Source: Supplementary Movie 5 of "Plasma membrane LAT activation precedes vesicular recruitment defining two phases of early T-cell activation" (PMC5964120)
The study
The authors film human Jurkat T cells as they are activated. They ask how two pools of the signalling adapter LAT, one at the plasma membrane and one in intracellular vesicles, relate to signalling microclusters.

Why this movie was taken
It is the segmentation and distance analysis of a lattice light sheet recording (Supplementary Movie 4). One Jurkat cell, transfected with LAT-neon green (green) and Halo-VAMP7 (red, a vesicle marker that partly overlaps vesicular LAT), was dropped on a coverslip coated with stimulatory anti-CD3ε antibody (HIT3a) and imaged soon after activation. Single panel, side view. Software steps are overlaid on the fluorescence: surfaces around LAT clusters (green) and VAMP7 vesicles (red), then spots for individual vesicles within the VAMP7 surfaces (cyan and pink/purple), then spots coloured by distance in µm from the LAT clusters. Spots and surfaces are computed, not stains. Frame interval and total duration are not given; no clock or scale bar is visible in the frames checked.

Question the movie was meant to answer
How far are individual VAMP7 vesicles from the LAT clusters, and does this distance change over time?

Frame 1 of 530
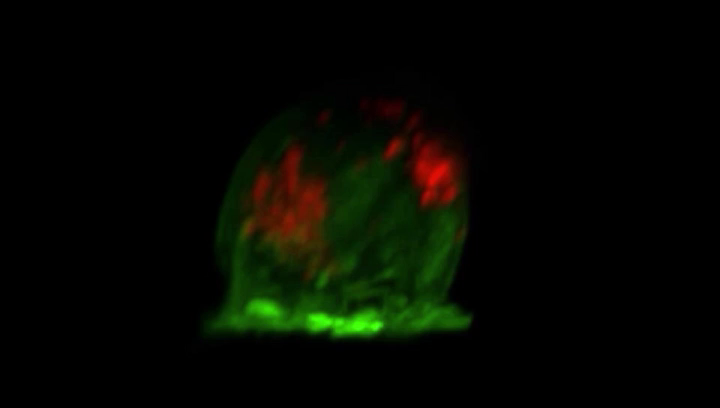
The Jurkat T cell has already settled and spread on the anti-CD3ε coverslip, with a broad, flat foot beneath a rounded body, and its LAT is already clustered at the contact while most VAMP7 compartments remain well above it. From other work, engaged receptors activate Lck and ZAP-70, which phosphorylates LAT. LAT then scaffolds Grb2, Gads–SLP-76 and PLCγ1 into microclusters that drive calcium and Ras signalling. LAT reaches these sites from the plasma membrane or from vesicles. VAMP7 is a vesicle SNARE, implicated elsewhere in delivering vesicular LAT to the synapse.

Here LAT-neon green outlines the cell sides and is brightest in a few patches at the base. These patches are probably signalling clusters, although LAT abundance does not report phosphorylation. Halo-VAMP7 marks two main groups, one high on one flank and one at mid-height on the other, plus scattered vesicles near the top. The mid-height group trails toward the contact, and its lower edge mixes with LAT signal, consistent with a shared compartment. The dim region between the groups is probably the nucleus.

So LAT clusters exist with little VAMP7 nearby. One frame cannot show which arrived first; the distance measurements will test whether vesicles approach the clusters.

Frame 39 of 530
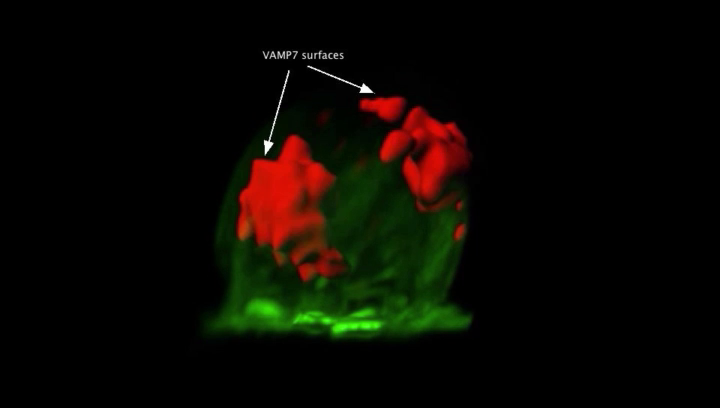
The cell itself does not change over this interval: the LAT and VAMP7 fluorescence stays in place while the software encloses it, so this is still one moment of activation and no vesicle delivery can be inferred.

The outlines do clarify the layout. The LAT surface takes in the thin central clusters pressed against the antibody-coated contact, but apparently not the bright LAT patch toward one edge, which sits slightly higher and could be a membrane fold or intracellular LAT. The VAMP7 surfaces show two separate pools flanking the probable nucleus. One stays high in the cell; the other descends to a lobe just above the clusters, leaving a gap.

That lower pool may lie around the centrosome, which in other T-cell studies moves toward the synapse and brings endosomes with it, but no centrosome marker is present. Each large surface probably merges many crowded vesicles, and a few dim ones near the top remain unenclosed, so individual distances cannot be read yet.

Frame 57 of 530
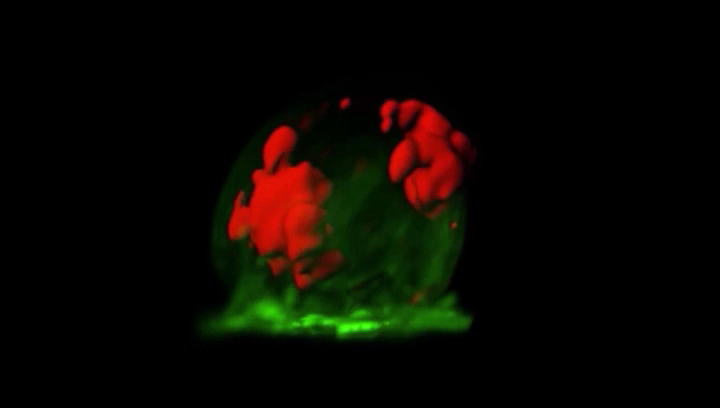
The recording now runs, and the VAMP7 compartments prove mobile while the LAT clusters at the contact hold their place. After a still hold, the two latest time points show the lower pool's upper lobe stretching toward the top of the cell as its flank and lower edge change shape. The cap of the high pool breaks into smaller pieces. This probably reflects vesicles shuttling along microtubules in both directions, although surfaces that merge and split crowded vesicles would also change shape.

The central LAT clusters stay bright and nearly stationary, as expected if they are tethered to receptors bound to immobilised antibody. The more lateral LAT patch blurs into its surroundings, so it looks less stable.

A small, dim VAMP7 spot appears just above the contact, away from the main pools, and persists across both time points. It could be a vesicle nearing the membrane, but its origin and any fusion are unseen. Both large pools remain well above the clusters, so there is no bulk delivery yet.

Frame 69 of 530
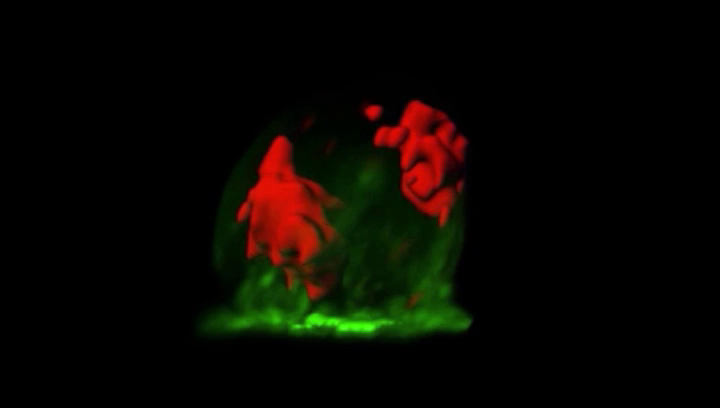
The lower VAMP7 pool is reorganising, with a modest net shift toward the contact. Its upper lobe first stretches further toward the top of the cell, then shortens, though it still stands well above the main mass at the latest time point. Its lowest tip meanwhile descends to just above the central LAT clusters, and its shoulder sends a tapered arm toward the cell centre that lasts over successive time points. Motor-driven vesicle movement along microtubules probably underlies this, although regrouping of crowded vesicles within one computed surface could look similar.

The high pool shows no comparable approach: fragments separate from its cap, then one drops and rejoins it.

At the contact, the central LAT clusters begin to enlarge as the tip comes down, with the one beneath it thickening most, while the lateral patch disperses. A small VAMP7 spot shows beside the tip at one time point and is then no longer separate. That could be local delivery or recruitment from the surrounding membrane, but a gap remains and no fusion is visible. The dim VAMP7 spot near the contact stays put, so proximity alone has not led to visible fusion.

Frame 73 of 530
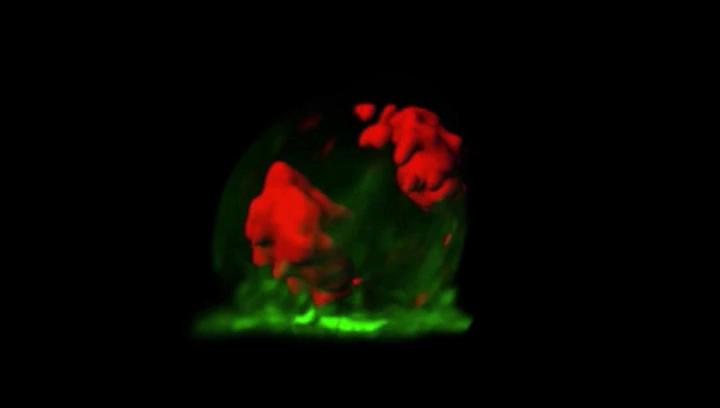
The lower VAMP7 pool draws in from above and edges a little closer to the contact. Its upper lobe drops markedly in one time step, while the lowest tip descends slightly, so the pool is mostly compacting, with little advance. The arm toward the cell centre persists, and a small VAMP7 spot is separate beside the tip again, close to where one showed briefly before. It could be a vesicle repeatedly leaving and rejoining the pool, perhaps on a microtubule, or one that hovers around the brightness needed to be enclosed.

The high pool stays far from the contact. Its downward tail disappears and a small spot shows lower on the same flank, possibly a detached piece, though one step cannot link them.

At the contact, LAT regroups into a broad plate and a separate cluster near the tip, and its outlined area keeps rising slightly. Growth therefore continues as VAMP7 comes closer, which fits delivery but equally fits recruitment or rearrangement within the membrane. A narrow gap remains, and no fusion is visible.

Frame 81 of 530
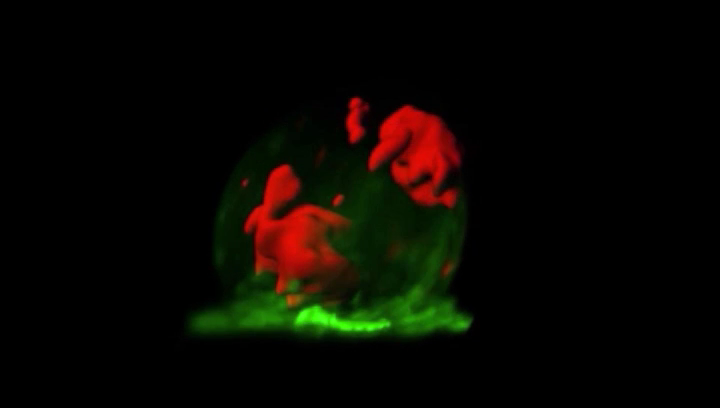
The main body of the lower VAMP7 pool sinks while its upper lobe narrows to a stalk and stays behind, so vesicles probably redistribute within the pool. Its lowest edge makes little net advance: one tip withdraws and another comes down beside it, and the small spot next to the old tip disappears without showing fusion.

At the contact, LAT's plate and separate cluster join early on, so the split I noted was brief; the joined end then thickens upward. LAT and VAMP7 now nearly touch in this view, partly because LAT has grown toward the pool. Delivery, local recruitment or membrane folding could each explain that.

A vesicle appears between the two pools, then lies nearer the lower pool's arm, suggesting transport. The high pool extends a finger inward as its fragments regroup, but remains distant. If the dim spot once near the contact is the one now higher along that flank, it has moved away, so vesicle traffic is not all toward the contact.

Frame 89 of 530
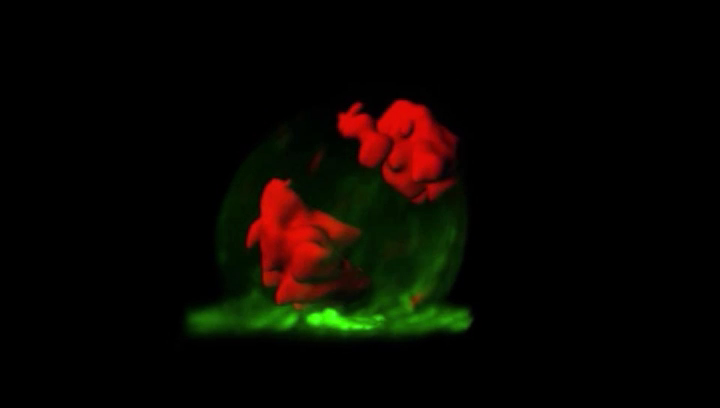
The lower VAMP7 pool keeps bringing membrane toward the contact. Its upper stalk shortens, then broadens into the main mass, while its lower edge descends in both steps and now sits just above the LAT clusters. Part of that gain may be the surface enclosing VAMP7 signal already visible below the old tips. The vesicle between the pools stays beside the inward arm, then is no longer separate as the arm lengthens. It probably joined that crowded compartment, though its merger is unseen.

On the opposite flank, a dim VAMP7 spot edges down, then appears much closer to the contact and the cell centre, beside a LAT-rich patch. If it is the same vesicle, the retreat I suggested earlier has reversed, as bidirectional microtubule transport would allow.

The high pool's fragments gather against its main mass without descending. The LAT cluster's raised end stays bright but lowers slightly and its flat part thins, so the closer VAMP7 has not yet brought visible cluster growth.

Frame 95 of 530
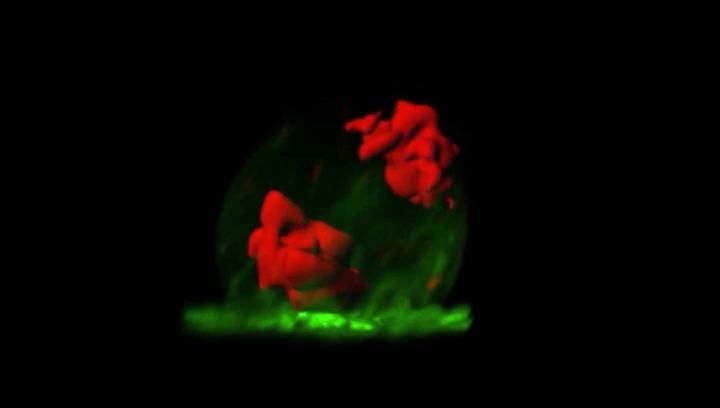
The lower VAMP7 pool thins out from above while its base reaches the LAT layer. Its upper lobe sinks in both steps and openings appear through its middle, so vesicles are probably spreading apart or moving out of the crowded core. At the latest time point one lower tip drops to the contact, taking in the small VAMP7 signal that lay beneath it, while the edge beside it stays higher. This is a local approach, and it does not mean the whole pool has arrived.

The LAT cluster loses its raised end, flattens, splits in two and extends toward the tip. That fits LAT spreading along the membrane, but it could also include new LAT from the pool; no fusion is visible. Fine LAT strands rise from the contact, possibly ruffles or tubules.

On the opposite flank, the dim VAMP7 spot holds near the contact, then appears higher and further out. If it is the same vesicle, it visited and left without visible delivery. The high pool's fragments merge and partly separate again, still far away.

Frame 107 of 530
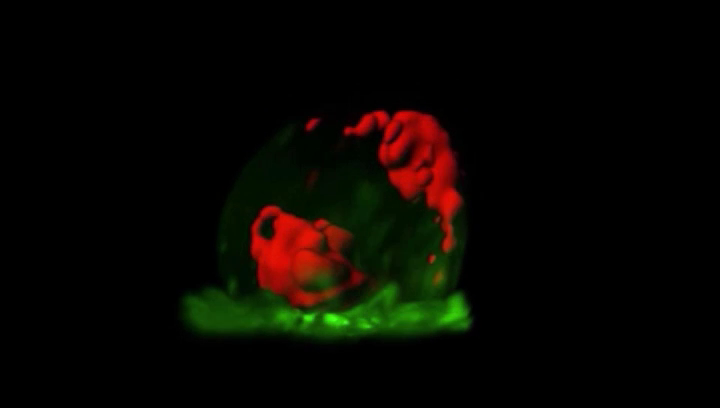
The high VAMP7 pool, which until now had stayed back, begins to extend toward the contact. At each step its lower end reaches further down the cell flank, finishing as a beaded tail with a small separate spot ahead of it. This stepwise, one-way extension suggests vesicles moving in file, probably along microtubules beneath the membrane. The tail still ends well above the contact, while the pool's main mass stays high and pieces of its cap spread the other way.

In the lower pool, the upper lobe separates, shrinks and is replaced by a loop on the main mass. The base stays just above the LAT layer, so its approach has stalled. LAT signal shows within a hollow in this pool, which could be vesicular LAT or LAT lying in front or behind.

The central LAT clusters briefly join, then break into small patches with less than half the outlined area, although the VAMP7 base lies directly above them. VAMP7 proximity therefore does not maintain the clusters here; dispersal along the membrane, dimming or internalisation could each shrink them. LAT-rich membrane thickens at the foot's edges and rises in a fold beside the pool, probably ruffling.

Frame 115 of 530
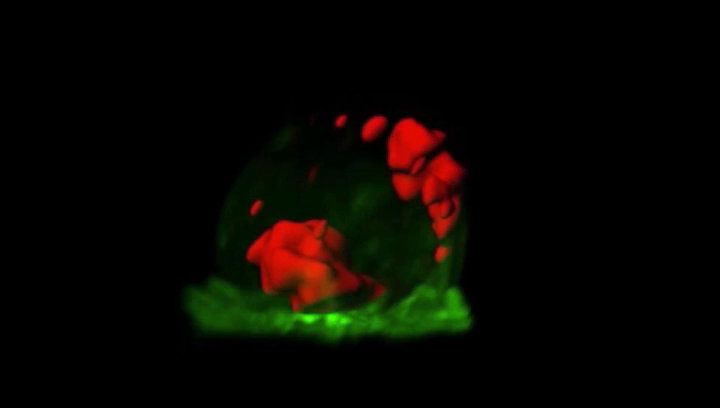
The lower VAMP7 pool now spreads sideways just above the contact. Its inward arm lengthens toward the cell centre in the first step and then holds, while one tip of the base stays against the LAT layer and the neighbouring edge lifts. A small VAMP7 spot appears ahead of the arm, almost on the LAT layer, then disappears. It could have fused, moved away or fallen below detection; no local LAT brightening favours fusion. The loop on the pool's far side opens and is lost, leaving one spot higher on that flank, so some vesicles may be leaving away from the contact.

The high pool breaks into discrete clumps and its beaded tail shortens to a taper with a separate spot below, so the one-way advance I described was not sustained. Bidirectional motor transport fits, though resegmentation contributes.

The central LAT patches join into an arc and separate again without clear growth. The fold beside the pool collapses while another rises nearer the foot's edge, probably ruffling independent of VAMP7.

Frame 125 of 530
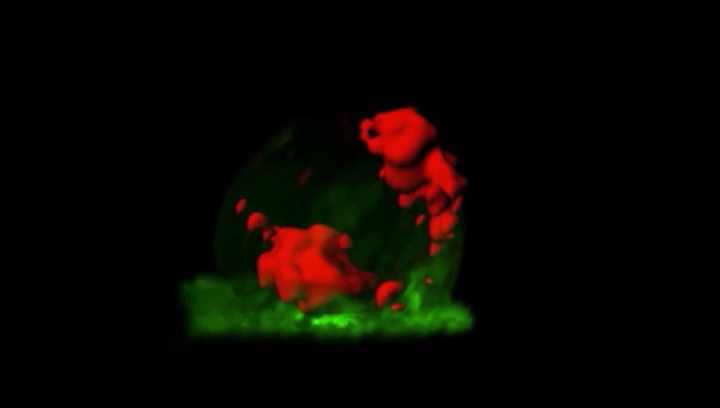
The lower VAMP7 pool now places a distinct compartment close to the contact, off the tip of its inward arm. It appears in the first step with a small spot beneath, almost on the LAT layer, and both remain through the next two steps as the larger one rounds up. Vesicles probably moved out along the arm and paused there, perhaps tethered before fusion. Its position makes it less likely that the spot I last saw vanish there had fused. Meanwhile, the pool's base holds just above the LAT layer, and pieces separate up the opposite flank, so traffic still runs both ways.

The high pool's tail lengthens again, reaching about where its leading spot had been, then breaks into beads; a tiny spot appears below, near the LAT-rich fold.

LAT brightens in an upright streak beside the new compartment. Ruffling or LAT-bearing membrane could explain this. The central LAT patches merge into a thin strip directly on the contact, with no clear gain that would indicate delivery.

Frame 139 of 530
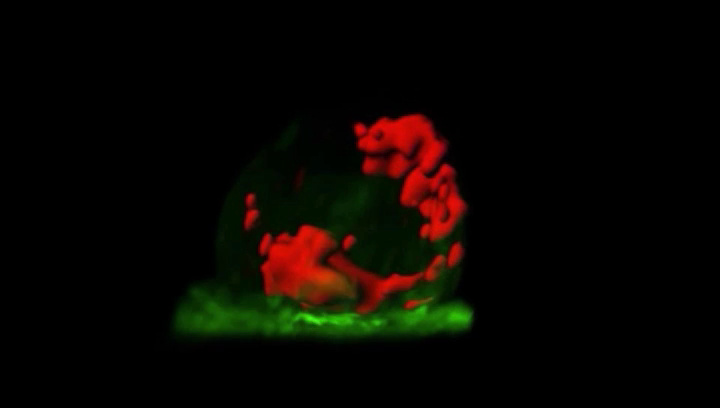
The two VAMP7 pools nearly link up beneath the probable nucleus, forming a chain of compartments just above the contact. The compartment I described as perhaps tethered before fusion first elongates, then is no longer separate from the lower pool's arm, so it more likely rejoined that crowded membrane. In the last step the arm reaches far toward the opposite flank. There the high pool's tail has shed vesicles that sit slightly lower at each step, ending almost at the arm's tip. Vesicles probably line up along microtubules curving around the nucleus, though the continuous arm may be separate vesicles merged by segmentation, and exchange between pools is unproven.

The small spot near the contact persists and stretches out against a LAT-rich patch, possibly tubulating, without visible fusion. The LAT streak beside it curls and collapses, favouring a ruffle. LAT now overlaps the lower pool's base, which could mean a shared compartment or LAT in front of it. The central LAT strip breaks up, then rejoins somewhat wider; this could be spreading or recruitment as readily as delivery.

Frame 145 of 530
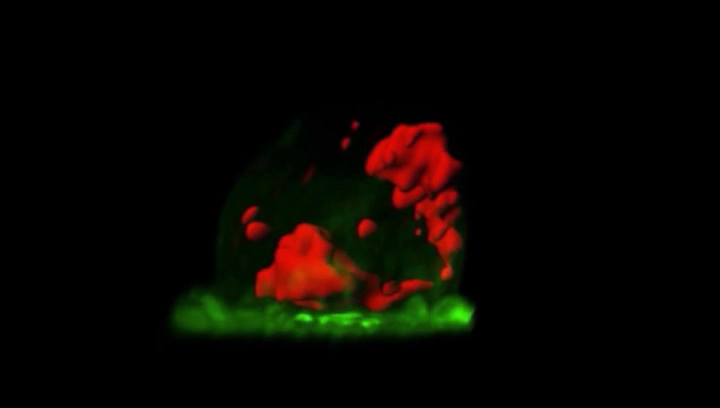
The bridge between the two VAMP7 pools proves transient. The lower pool's arm first shortens to a stub below the probable nucleus, then reaches out again as a tapered strand. The high pool's tail meanwhile descends as a blunt lobe, then thins to a thread with a bead at its tip, close to the arm's end. Such stretching probably reflects vesicles or tubules pulled along shared microtubules, but crowded vesicles merged by segmentation could mimic it, and a gap remains.

The vesicle between the pools moves up and away from the contact, then pauses, so bidirectional traffic continues. The small VAMP7 spot I thought was tubulating against LAT is lost in the first step. It may have fused, joined the arm or dimmed; no local LAT flash singles out fusion. LAT domes rise nearby later, but also elsewhere along the foot, which favours ruffling.

The central LAT strip breaks into separate patches without clear growth, so its recent widening was not sustained delivery.

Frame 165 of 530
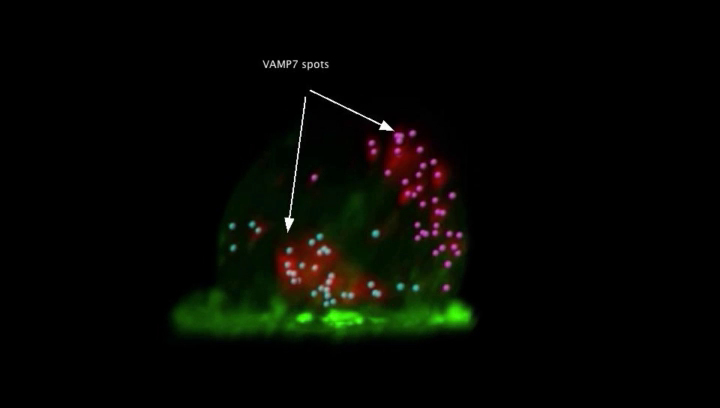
The VAMP7 compartments regroup over two time points and are then held at a single one, so the later switch from surfaces to spots is not vesicle dispersal. First the far end of the lower pool's arm breaks into separate pieces and the pool's outer edge draws in. Then the pool rounds into a compact block, while the vesicle between the pools elongates toward the high pool. A microtubule motor could be pulling it, yet it carries only one spot, so blurred motion is also possible.

The spots resolve each pool into dozens of probable vesicles, and a dim one near the top is now counted. Where the arm seemed continuous, spaced spots lead toward the high pool's tail, so the bridge I described was probably a file of vesicles, not a continuous membrane. The lower set, assigned separately from the high one, has its nearest members just above the central LAT clusters; most others sit well back.

LAT regroups into a small cluster and a broader plate, and its outlined area grows severalfold across the two steps, before the surfaces are removed. This recovery occurs with the pool's base just above it, so delivery is possible, but recruitment or coalescence along the membrane would look the same, and no fusion is visible.

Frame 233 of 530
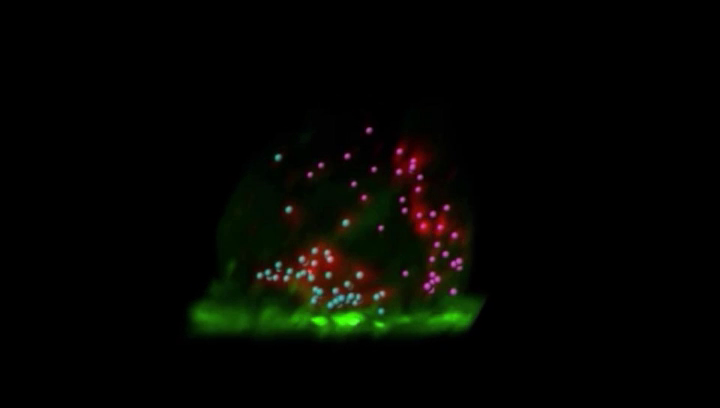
The lower VAMP7 pool settles into a flatter arrangement, with more of its vesicles packed just above the central LAT clusters. At first its spots arch high around one flank; later many lie in a dense basal row while others trail outward. This fits microtubule-based redistribution toward the contact, although visible, separable spots can also change with detection. One spot ends almost on the LAT layer above a small LAT patch, as others did briefly earlier, but no fusion is visible.

The high pool sends a file of vesicles down to the lower pool's arm, nearly meeting it, before the file breaks up and its end pulls back. Its cap thins while scattered vesicles appear over the top of the probable nucleus, so this traffic is not uniformly directed to the synapse. Some spots assigned to the lower set also lie high up, so assignment does not prove origin.

LAT joins into a strip, then splits into patches again without sustained growth. The foot's outer edge draws in slightly on the lower pool's side, probably through actin remodelling.

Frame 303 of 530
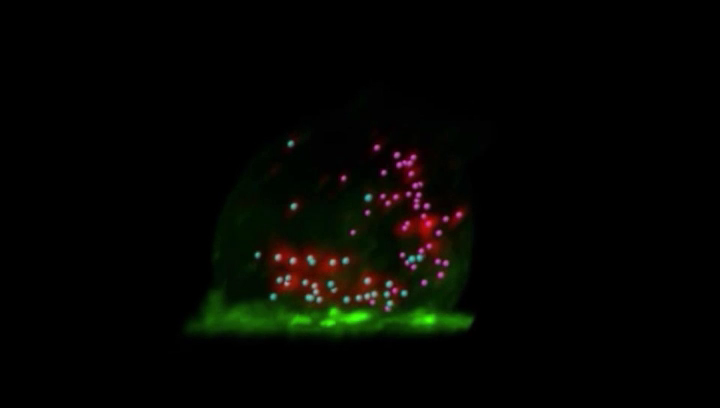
The VAMP7 vesicles keep exchanging positions around the probable nucleus, and the boundary between the two pools blurs. The high pool's tail reaches down, thins, then extends again as vesicles line up from the lower pool's arm toward it. By the end, spots of each set lie within the other's territory: some lower-set spots sit in the high pool's tail, while a few high-set spots surround the arm's tip. Vesicles could have crossed along shared microtubules, but reassignment of spots by the software would look the same.

The lower pool's dense basal row loosens into two tiers, so the packing near the LAT clusters that I described was not lasting. Individual vesicles repeatedly come almost onto the LAT layer and then disappear or shift, without visible fusion. Faint LAT signal mixes with the lower pool midway, consistent with a shared compartment or overlap in depth.

The central LAT patches merge, then split again without sustained growth. A lateral patch brightens late with few vesicles close above it, which favours membrane rearrangement or local recruitment over VAMP7 delivery there.

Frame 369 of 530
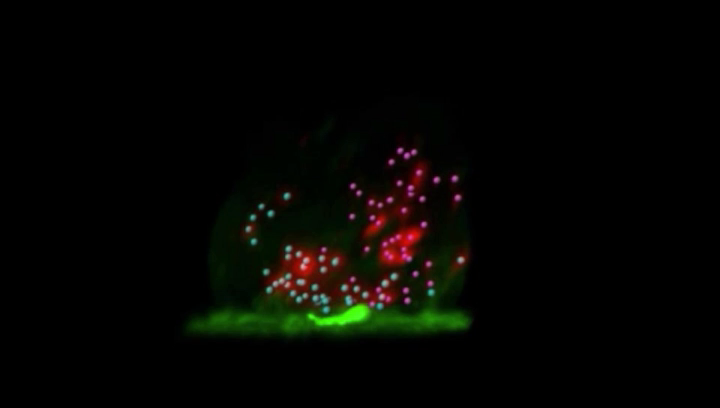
The central LAT signal now consolidates into one large cluster. Separate patches coalesce, then over about ten time points the cluster's outlined area roughly doubles, and it lengthens and thickens with its inner end rising toward the vesicles. LAT clusters gained area in a similar way early on, as the lower pool first came down, so such gains recur. Coalescence probably explains much of this one, since neighbouring patches vanish and the late lateral patch fades as the cluster grows. In the fluorescence recording behind this analysis, LAT at the centre of the contact does not rise over about this period, while the surrounding foot dims. LAT is therefore probably concentrating there more than accumulating, and any delivered LAT would have to be a modest share.

VAMP7 vesicles are well placed to contribute: many line up just above the cluster, and one spot sits in the LAT layer beside it for two time points before it is no longer seen there. No fusion is visible, so proximity and growth are only correlated.

The high pool's bright main mass sinks partway toward the contact while its cap stays up, and vesicles mix beneath the probable nucleus, which fits microtubule transport. The sparse vesicles near the top also give way to an arc lower on the lower pool's flank, though not all traffic reaches the contact.

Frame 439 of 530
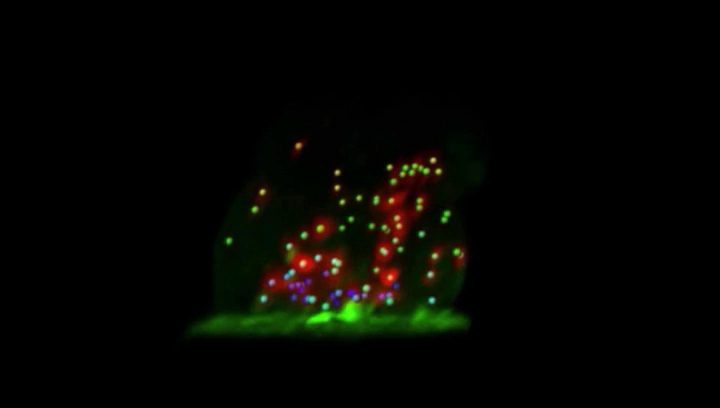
The VAMP7 vesicles keep a standing layer near the LAT cluster while a larger reserve stays further away. The distance coding, first applied at an unchanged time point, puts the nearest vesicles in the lower pool's base and beneath the probable nucleus, and vesicles with near values are present at every later step. Individual membership shifts, which suggests continual exchange, although spots are not tracked. One spot that seems almost to touch LAT is coded as more distant than some above it, so it probably lies in front or behind. Some near-contacts I described earlier may likewise have been overlap in depth.

Traffic still runs both ways: a compartment separates from the top of the lower pool and stays high, while the high pool first compacts, then stretches into a column toward the contact, probably along microtubules.

Near vesicles gather around the LAT cluster's inner end before it rises into a peak and the cluster nearly splits. The earlier gain has therefore not continued as steady growth. Delivery, recruitment or membrane folding could raise the peak; no fusion is visible.

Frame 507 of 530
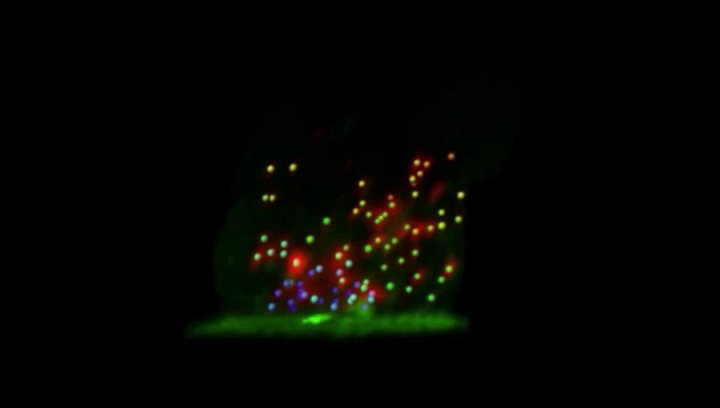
The LAT cluster loses its raised inner half as an outlined cluster while VAMP7 vesicles stay beside it. The peak first thickens and rejoins the flat part, then separates, and in one time step it is no longer enclosed. LAT does not vanish there: a dimmer LAT dome remains at that site, holding a fairly steady brightness through the rest of the interval. The peak therefore probably fell below the level needed to count as a cluster, through LAT spreading, a fold relaxing or photobleaching. The flat cluster persists but thins.

Meanwhile the lowest compartment of the high pool's column detaches, settles beside the peak and flattens along the contact before dimming. Its arrival brings no lasting cluster growth. Faint VAMP7 overlaps the remaining dome, without visible fusion.

The rest of the column withdraws upward and spreads outward, so its approach was temporary. Several vesicles beside the dome now read as further from LAT although they remain low, probably because the dome is no longer counted as a cluster. The coded distance therefore depends on which LAT is outlined as well as on vesicle transport. The lower pool still keeps near vesicles above the surviving cluster.

